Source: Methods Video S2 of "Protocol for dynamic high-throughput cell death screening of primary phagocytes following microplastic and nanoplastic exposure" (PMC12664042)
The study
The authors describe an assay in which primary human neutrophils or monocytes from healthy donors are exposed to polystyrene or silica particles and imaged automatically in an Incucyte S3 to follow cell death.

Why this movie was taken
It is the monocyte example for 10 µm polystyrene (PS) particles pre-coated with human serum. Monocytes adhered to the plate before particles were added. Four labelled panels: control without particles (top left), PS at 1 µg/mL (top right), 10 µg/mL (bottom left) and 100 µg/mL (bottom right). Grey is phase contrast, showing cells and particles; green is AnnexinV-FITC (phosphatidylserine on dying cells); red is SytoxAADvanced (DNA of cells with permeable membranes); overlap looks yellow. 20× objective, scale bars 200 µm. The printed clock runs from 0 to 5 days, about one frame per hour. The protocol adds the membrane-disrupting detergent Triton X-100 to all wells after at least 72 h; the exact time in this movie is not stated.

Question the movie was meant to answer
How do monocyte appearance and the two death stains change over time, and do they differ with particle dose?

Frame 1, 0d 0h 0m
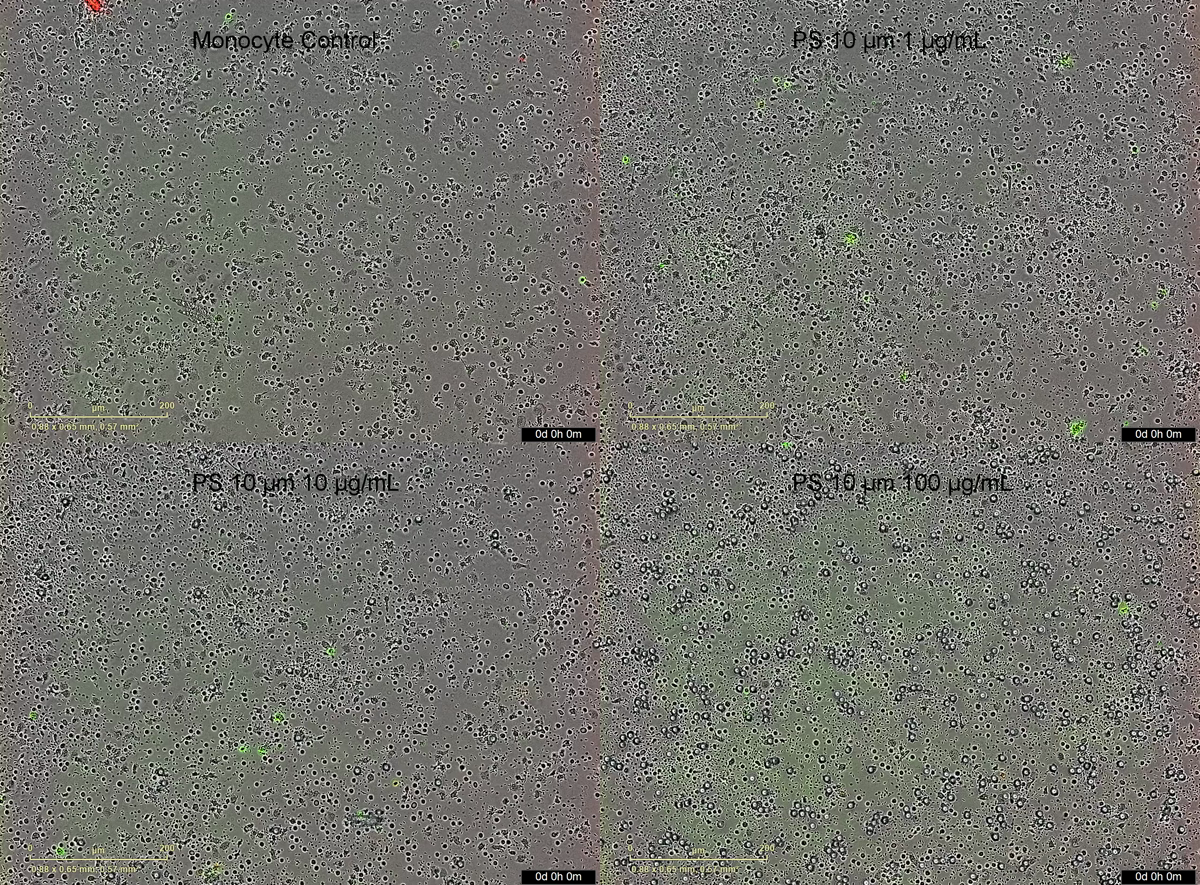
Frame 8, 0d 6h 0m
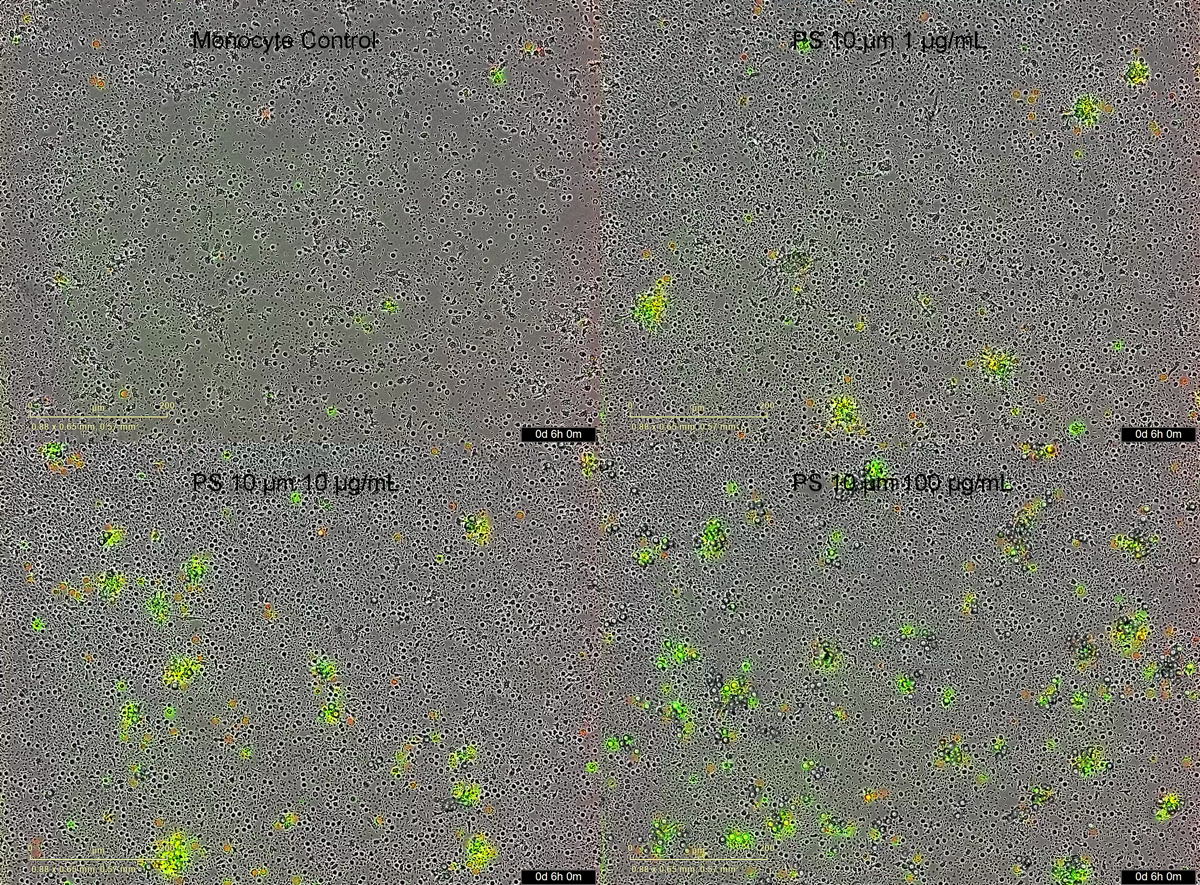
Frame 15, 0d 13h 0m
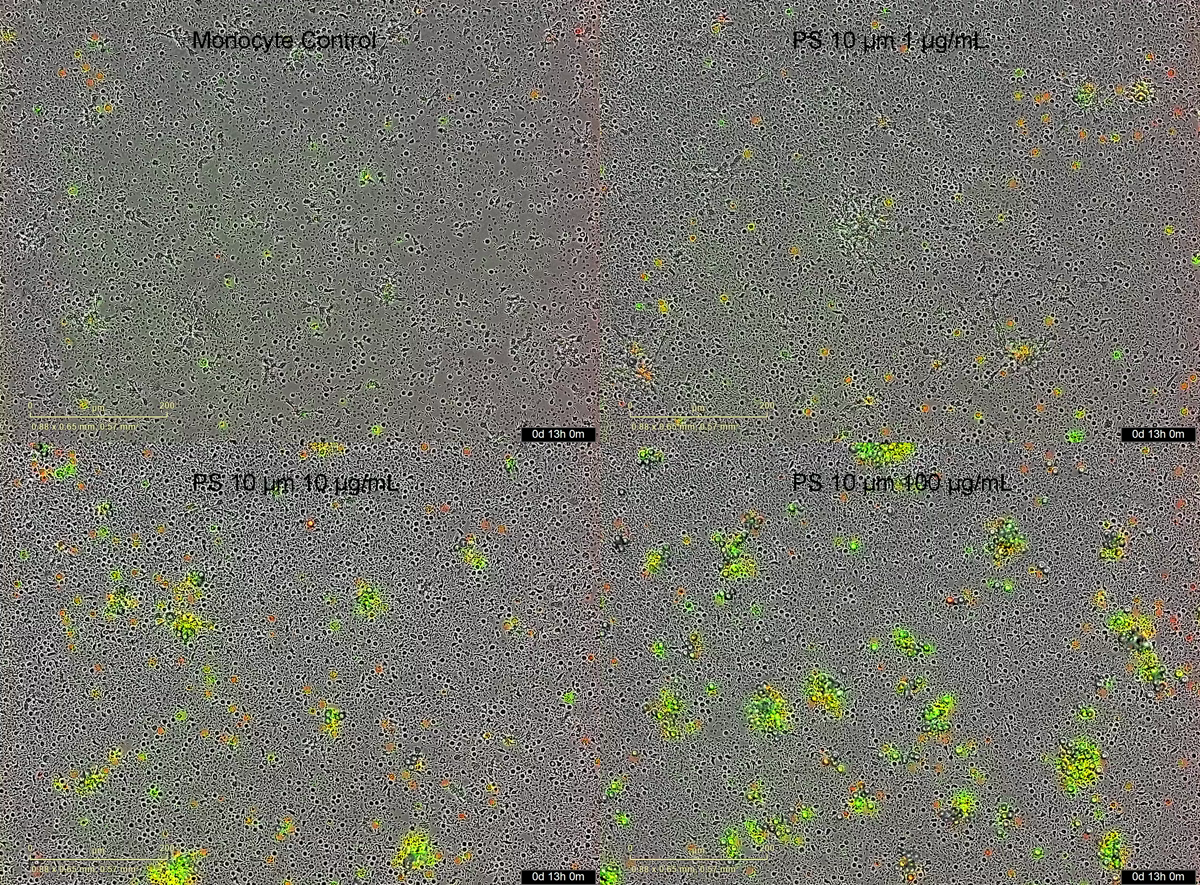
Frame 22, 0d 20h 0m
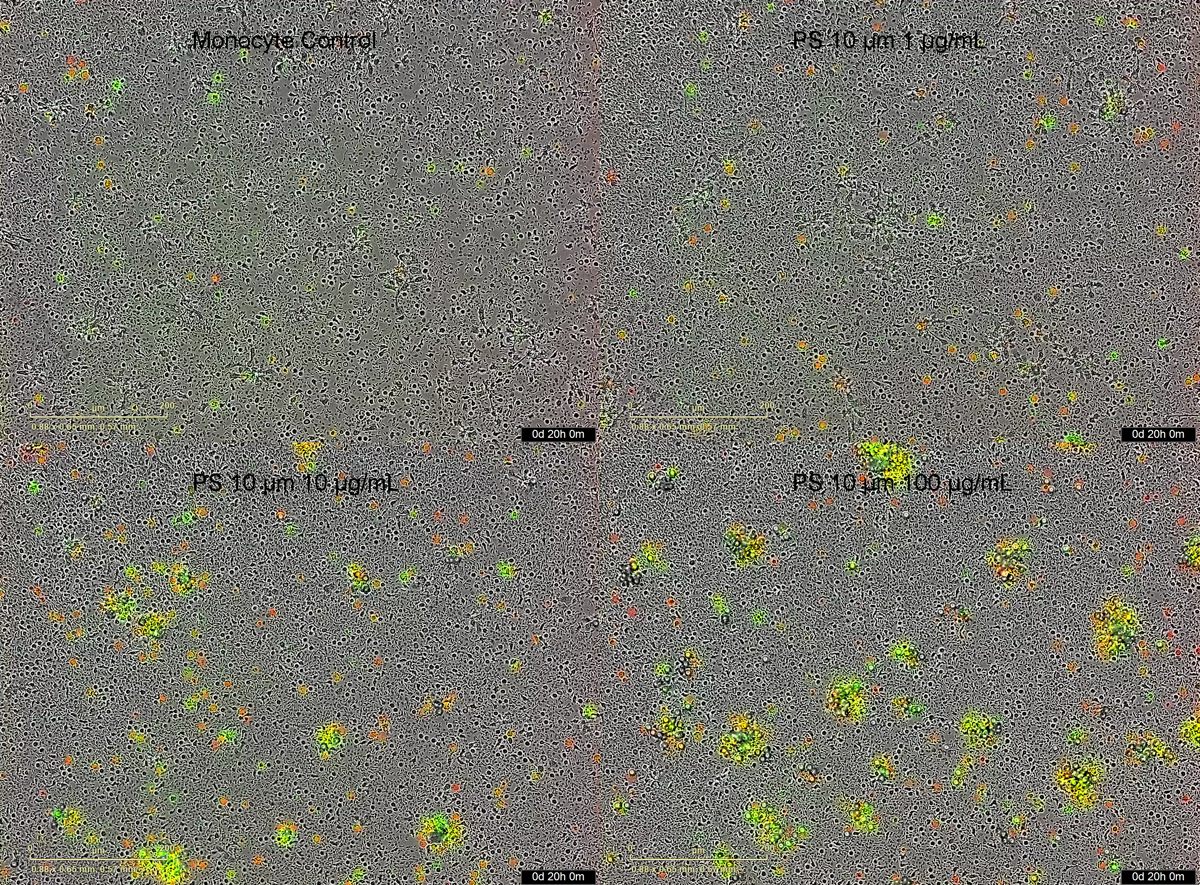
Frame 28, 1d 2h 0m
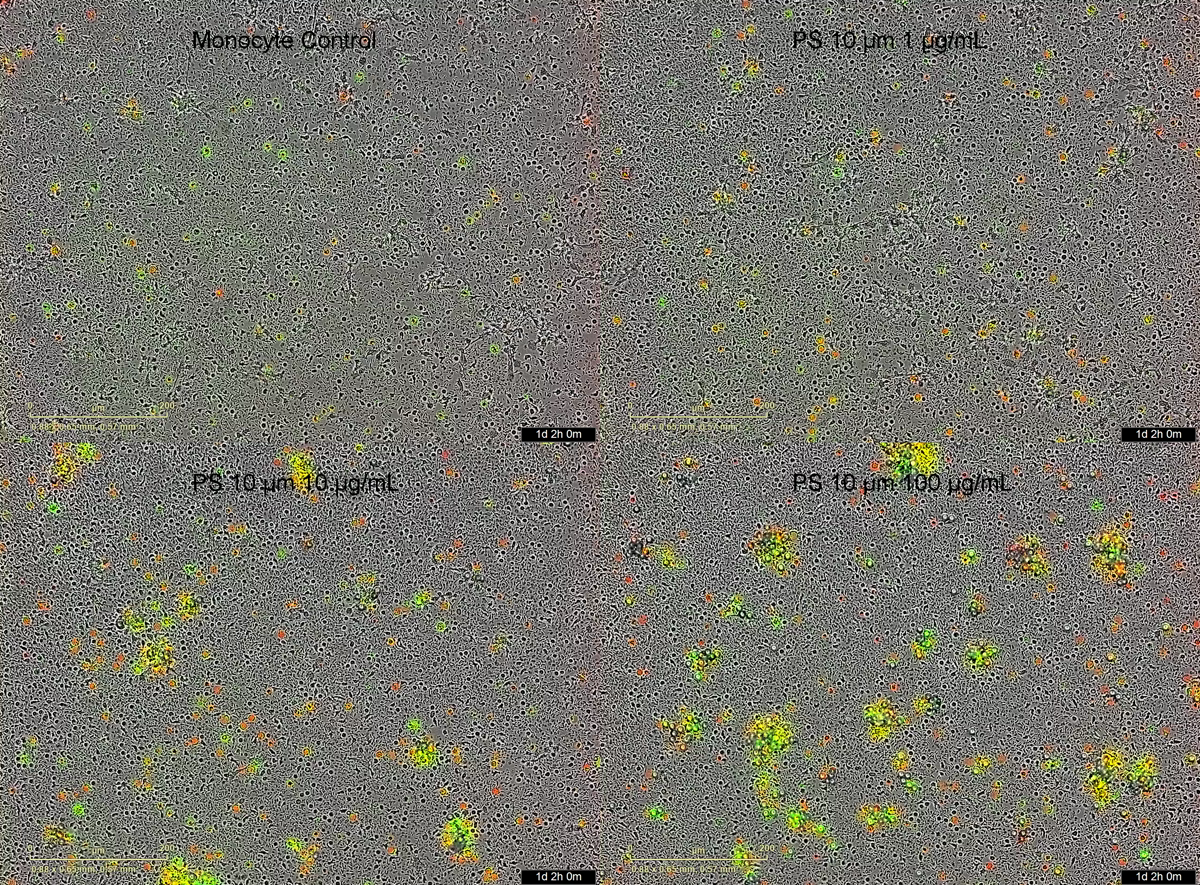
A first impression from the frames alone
Very few beads seed large death-rich clumps; clump number may follow bead number at low dose and saturate at high dose. Seen: at 6 h there are about 6, 23 and 38 stained clumps at 1, 10 and 100 µg/mL, against 2 in the control, and clumps at 1 µg/mL are as big as many at 100 µg/mL although almost no beads are visible. Known physics: a 10 µm polystyrene sphere weighs about 0.55 ng. Inference, assuming roughly 0.1 mL per 96-well and a field near 0.5 mm2 (neither is stated): one field should hold a few, a few tens and a few hundred beads. Clump number would then be roughly one per bead at the two low doses but far fewer than one per bead at 100 µg/mL. One large, serum-coated, hard-to-engulf sphere could start a self-amplifying gathering of many cells, like a small swarm, so mass dose would be a poor predictor of response. Carried-over aggregates or donor platelets in the bead suspension are alternatives.

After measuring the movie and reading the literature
A few plastic beads gather dying cell clumps
In one field of human blood monocytes at the lowest plastic dose, all four bead-like objects found at one hour lay at four of the five cell clumps that were stained as dying an hour later, and these clumps grew as large as many in a well given 100 times more plastic.

Leukocytes that meet an object too big to swallow often pile onto it. The first reader proposed that in this assay each of a few 10 um beads starts a large dying clump, with saturation at high dose.

What cannot be tested here: which cells form the clumps, whether they are drawn in, and whether bead-free supernatant does the same. There is one field per dose, one donor and one frame per hour. The neutrophil movie is no help, as its control is clumped from the start.

The clumps are real. At 6 h, 0, 5, 13 and 22 AnnexinV patches exceed 1000 um2 at 0, 1, 10 and 100 ug/mL; the largest at 1 and 100 ug/mL are alike (3267 and 3362 um2). The 1 ug/mL clumps shrink by 13 h.

The bead arithmetic holds after correction: 200 uL per well predicts about 6.5, 65 and 650 beads per field; a classifier found 2-4, 31-39 and 265-334 at 1 h.

Do low-dose clumps start at beads? All 4 bead-like objects at 1 h lie at 4 of 5 clumps at 2 h, where 12% of cells would, including cells in equally crowded places. Bead-like rings appear in 10 of 19 clump observations at 1 ug/mL, against 11 of 76 and 4 of 51 in bead-free clumps. Against this, the positional link is 3/4 at 3 h and 2/4 at 4 and 6 h, about half the clumps show no bead in a given frame, and the same test at 10 ug/mL was significant at one of four settings. Clump movement may explain the decay, but I did not track it.

'One per bead' fails at 10 ug/mL, where clumps hold a median of two. At 100 ug/mL clumps pool beads (median four), so clumps per detected bead fall to about 0.1. Clump size rises with beads inside a well, yet median size falls with dose; a limited pool of cells is a possible reason (inference).

The paper mentions clumping, not seeding. Its Fig S2B early AnnexinV slopes are nearly flat with dose in three donors, but its Sytox slopes rise steeply, so saturation applies to clump number in this field, not to death in general.

Nearest known work reports neutrophil swarms on targets and monocytes alone mostly not swarming, so contaminating neutrophils are a serious alternative. Fluorescent single beads, neutrophil-depleted wells and bead-free supernatant would decide. Seen: co-location, four of four, one field. Untested: cause and mechanism.

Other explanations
1. Pre-formed cell aggregates or donor platelets, or debris in the bead suspension. For: clusters and small specks at frame 1, densest in the 1 ug/mL well; a debris-like object at 10 ug/mL; half of clump observations without a bead. Against: crowded places without a bead-like object were no closer to later clumps than other cells (12% v 12%). Bead-free supernatant not tested. About 0.15.
2. Well-to-well difference in cell number. For: more cells at frame 1 in the 1 ug/mL field than in control; one control field only. Against: same texture-matched null. About 0.1 as main cause.
3. Classifier sees gaps in cell clumps. For: bead-free clumps gave 11/76 and 4/51 hits >0.3. Against: 10/19 at 1 ug/mL; no held-out control object >0.42 in 14 frames, while 1 ug/mL gave scores up to 0.92. About 0.15.
4. Contaminating neutrophils start or form the clumps: not excluded; published monocytes alone mostly do not swarm. Changes the cell type, not bead seeding. About 0.3.
5. Dye on beads or autofluorescence. Against: free beads at 100 ug/mL, frame 1, are unstained. <0.03.

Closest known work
Nearest opened: PMC8152805 (passages). Human leukocytes on bioparticle targets; neutrophils swarm; monocytes alone did not recruit like a swarm except in one donor. Same: leukocytes gathering on a fixed target. Differs: patterned S. aureus bioparticles rather than plastic spheres, and no plastic dose series. Left as new: bead-like objects at very low plastic dose coinciding with death-stained clumps in a nominal monocyte layer, and fewer clumps per bead at high dose.
PMC12664042 (source, opened): same movie; clumping mentioned, stained area plotted, no seeding.
PMC5965455 (opened, passages): large microbes trigger neutrophil clusters; 4 v 30 um beads differ. Differs: neutrophils, fungi.
PMC5319838 (opened, passages): Mtb clumps start a macrophage death cascade. Differs: needs bacterial growth.
PMC8298094, PMC7372224: openings only, swarms around one pioneer cell or a wound core.
Giustarini et al. (parent study): not found in searches, not read.

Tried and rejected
Strict template matching: specific but few beads found even at 100 ug/mL. Low-pass darkness: 74 false objects in control. Counting beads after Triton: none identified by eye at 1 ug/mL, few at 10; this also means the seeding beads could not be confirmed at the end. Bead-to-clump position test: uninformative at 100 ug/mL, significant at only 1 of 4 settings at 10 ug/mL. 'One clump per bead' at 10 ug/mL: rejected; 31-39 detected beads, 13-23 clumps, median 2 beads per clump.

